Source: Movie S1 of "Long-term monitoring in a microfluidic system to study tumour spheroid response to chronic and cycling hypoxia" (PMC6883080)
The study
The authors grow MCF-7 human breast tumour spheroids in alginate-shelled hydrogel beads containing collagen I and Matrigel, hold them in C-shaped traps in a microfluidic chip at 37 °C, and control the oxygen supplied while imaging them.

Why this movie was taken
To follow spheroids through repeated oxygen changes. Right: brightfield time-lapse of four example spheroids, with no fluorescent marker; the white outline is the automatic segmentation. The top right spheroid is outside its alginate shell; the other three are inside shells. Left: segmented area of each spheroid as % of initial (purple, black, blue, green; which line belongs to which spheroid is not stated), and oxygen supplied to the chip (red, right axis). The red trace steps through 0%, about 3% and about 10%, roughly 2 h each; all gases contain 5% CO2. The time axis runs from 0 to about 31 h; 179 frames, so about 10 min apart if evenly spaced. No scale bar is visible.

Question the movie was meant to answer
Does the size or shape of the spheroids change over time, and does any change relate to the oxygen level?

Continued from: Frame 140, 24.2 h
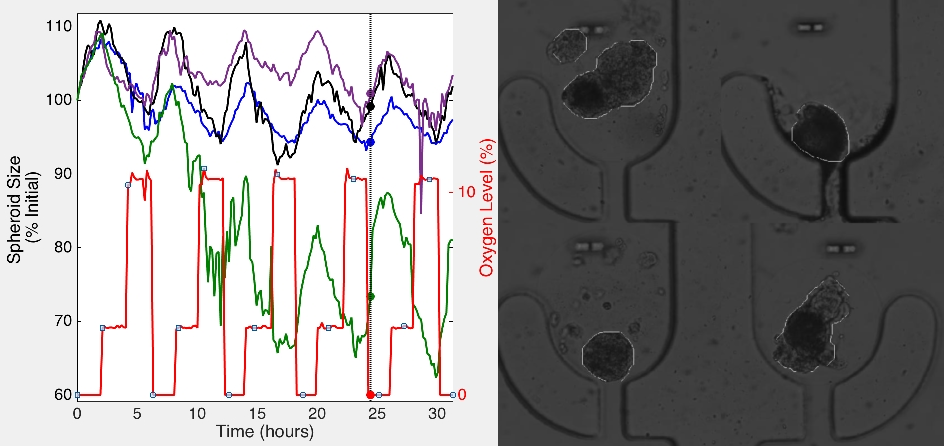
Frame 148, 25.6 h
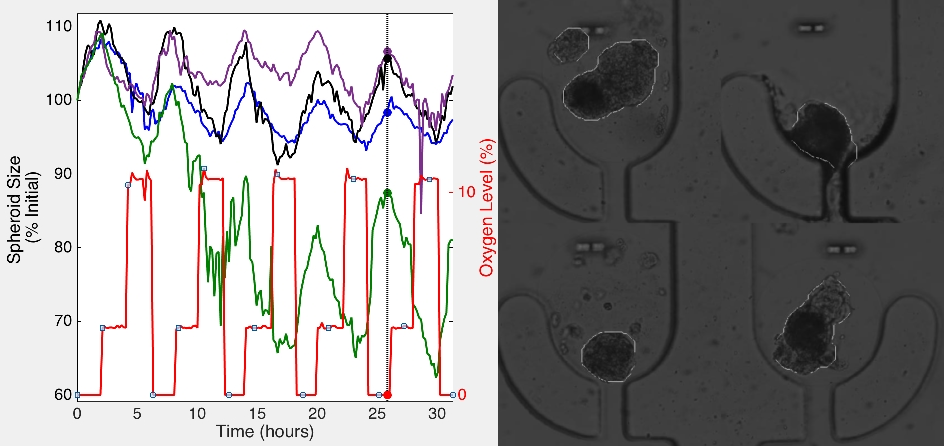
The spheroids swell through their fifth anoxic period, and all four are still near their highest areas of this cycle when it is about to end. At a steady 0%, the two largest areas climb from about 101% to 107% and from 99% to 106%. The tissue that had not yet responded at 24.2 h now grows from 94% to 98%, so its response was delayed, not absent. Continued gain under constant anoxia again fits reduced ATP causing water uptake or slackening cortical tension, though neither is measured. The first peaks below its previous 109% but the second exceeds its previous 104%, so repeated cycling has produced no shared loss of responsiveness.

The unshelled spheroid's area leaps from 73% to 82% within about 10–15 minutes, then slows towards 87%. Its dense body gains about 14% over the interval and extends toward the trap neck, but only about 4% during the leap. The swelling is therefore real, and the abrupt part is the outline taking in a pale margin at the neck. The lobed aggregates stay intact.

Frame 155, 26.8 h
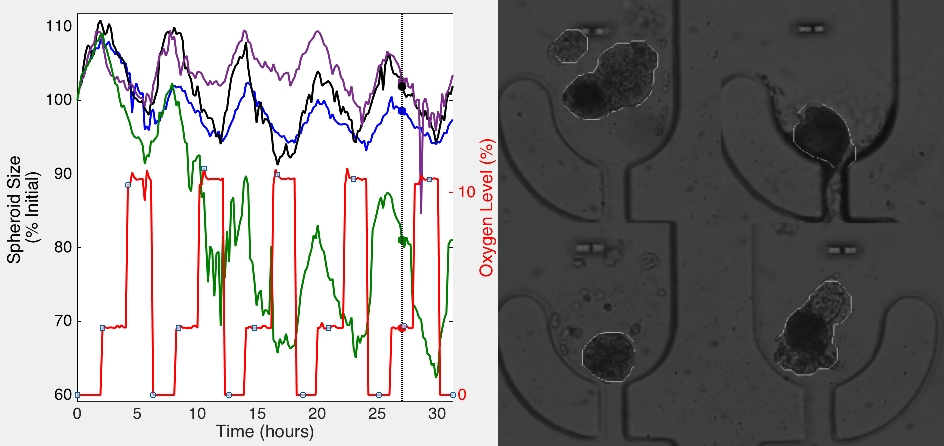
The spheroids switch from swelling to compacting as supply returns to about 3% near 25.9 h, and three of them do so within 10–20 minutes. The usually fastest tissue shrinks at the first 3% reading, from 106% to 104.5%, then more slowly to about 102%. The smallest-responding tissue is still growing at the step, peaks at 100.5%, drops to 99% and then nearly holds. The largest stays near 106% at first and loses most of its 4 points later, reaching about 103%. Growth lasting right up to reoxygenation in one tissue again suggests that returning oxygen, rather than a size ceiling, ends its swelling, probably by restoring ATP for ion pumping or cortical tension.

The unshelled spheroid declines from 87% to 81%, mostly gradually. Its dense body shrinks by about a tenth over the same time, so the decline is real compaction, and the outline's pale margin beside the trap neck if anything hides part of it. The lobed aggregates keep their arrangement, with no visible shedding.

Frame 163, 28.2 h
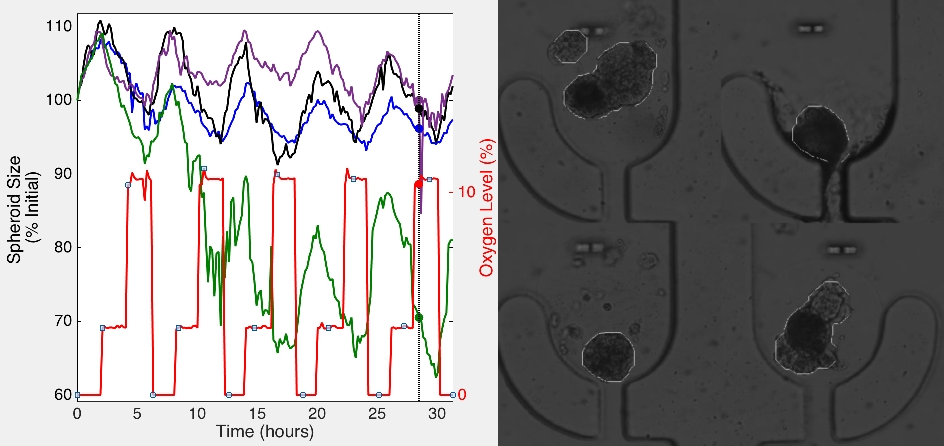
The shelled spheroids keep compacting at 3% oxygen, and two of them lose a little more as supply steps up to about 10% near 28 h. One stays near 101% before the step and reads 99% just after it. Another goes from about 102% to 100%, though its trace flickers by almost as much. Deeper cells may be regaining ion pumping or cortical tension. However, these losses come within a frame or two of the step, so the roughly 20-minute delay I used at 23.0 h to argue against an optical shift is not repeated here. The third tissue shrinks smoothly from 98.5% to 96% with no break at the step, so 3% alone seems to sustain its recovery.

The unshelled spheroid's area holds near 80%, then plunges to 72% while supply is still at 3%. Its outline drops the pale margin at the trap neck and closes around the dense body, which stays intact, so the plunge is mainly segmentation. The dense body does shrink by about 6% over the interval, so this tissue too is still compacting.

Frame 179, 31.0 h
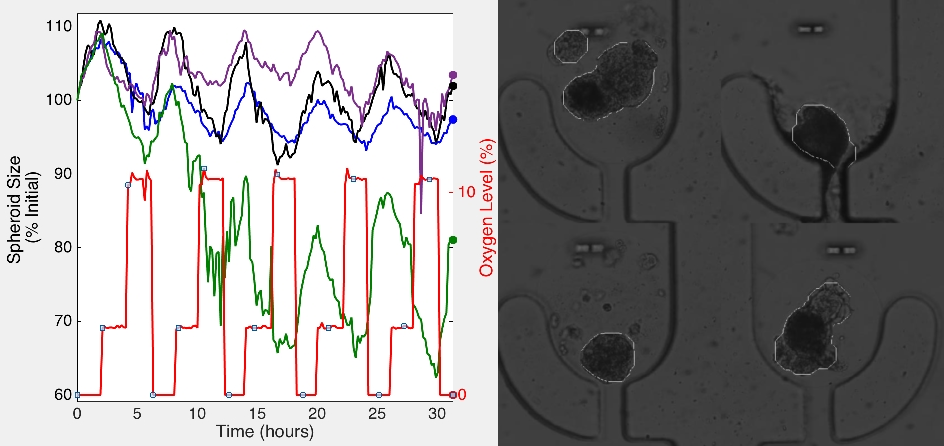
The spheroids finish compacting at about 10% oxygen, then swell again as supply falls to 0%, their sixth anoxic exposure. One shelled tissue shrinks from 99% to about 94.5%, then regrows to 102%; another turns from 94% to 97%. The third, despite flicker, rises from about 96% to 103%. Its isolated plunge to 85% comes from one frame in which the outline leaves out the small satellite cluster, which identifies it as the two-part aggregate; the cluster itself is still there. The upturn begins close to the drop, so its exact lag is unresolved, but speed and reversibility still favour impaired ion pumping or slackening cortical tension over growth or death.

The unshelled spheroid's trace reaches its lowest value, about 62%, then 71% before leaping to 81%. Its dense body grows by roughly a tenth, so the early rise includes real swelling, while the last jump comes as its outline adds a spur at the trap neck.

After 31 h the shelled aggregates remain intact and within about 4% of starting area, so their oxygen-linked size changes look largely reversible. The unshelled body swells on cue but remains about a quarter smaller than at the start, through compaction or cell loss. Without a constant-oxygen control here, that drift cannot be attributed to cycling.

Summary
Each spheroid is a cohesive MCF-7 tissue whose size probably reflects a balance between water entry, ATP-dependent ion pumping and cortical tension. None of these is measured here. Oxygen is supplied in about 6 h cycles, and the tissues swell in all six anoxic exposures (beginning at 0, 6.2, 12.1, 18.1, 24 and 30.2 h). The three shelled spheroids gain roughly 6–14 points per full anoxic period, the compact round one most and the single-outline lobed one least. Most turn within tens of minutes of the step to 3%, then keep compacting through 3% and into 10%, with troughs near 91–102%.

The response persists, but its size and timing vary between tissues and cycles. At 31.0 h, partway through the last anoxia, the shelled three stand near 97–103%. The fourth trace, the unshelled spheroid's, falls as low as 62% and ends near 81%. Its abrupt jumps come from an outline that gains and loses pale margin beside the trap neck and wall. The slower changes are real: its dense body swells in every anoxia and shrinks afterward, while its peaks fall from about 113% to 107%, 90%, 87% and 87% of the starting area and its troughs to about 70%.

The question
The movie answers this partly. Size does change with oxygen: area peaks around the end of anoxia (about 2, 8, 14, 20 and 26 h) and is lowest late in the 10% phase or around the next drop (about 6, 12, 17–18, 23–24 and 30 h). The frames at 10.6, 17.2 and 23.0 h show compacted states, and 31.0 h shows renewed swelling. Shape changes little in the shells: lobes persist and no aggregate breaks up. The unshelled body does change shape with oxygen, filling the corner beside the trap neck in anoxia and drawing back at 10%.

Some upturns precede the recorded drop (24.2 h), and projected area cannot separate volume from flattening. There is no constant-oxygen control here, but in a companion recording from the same study an encapsulated spheroid stays level for 2 h at 9.5% oxygen, grows by about 15% at 0% and then shrinks back, so swelling is not a start-up effect.

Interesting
First, compaction begins at 3% oxygen, and three of the four tissues lose most of their swelling there; the single-outline lobed one loses about as much again at 10%. Mitochondria in other human cells are half-saturated near 0.1 kPa [PMC7072730], so 3% may restore volume control except where consumption starves inner cells. Swelling after energy loss is known in other tissues, and both ion pumps and a contractile cortex have been proposed to expel the water [PMC4383472]. I am fairly confident of the pattern, but not of the mechanism. Finer oxygen steps, respiratory, ion-pump and myosin inhibitors, and three-dimensional imaging of cell volume would test it.

Second, the lobes do not merge, and the small cluster beside one aggregate stays separate for 31 h. Matrix between them, or high tissue stiffness, could prevent rounding, and dark and pale lobes may differ in thickness or cell state. The persistence is clear; the cause is a guess. Labelled E-cadherin and matrix, with and without oxygen cycling, would help.

Third, only the unshelled spheroid loses lasting size, mostly between 8 and 12 h, just as rounded, cell-like bodies become more evident between it and the trap wall. Cells may be leaving it, or the tissue may be compacting without a shell, with debris carried in by flow. I am unsure, as no cell was seen to detach. Nuclear and viability labels, comparing shelled and unshelled spheroids, would distinguish these.

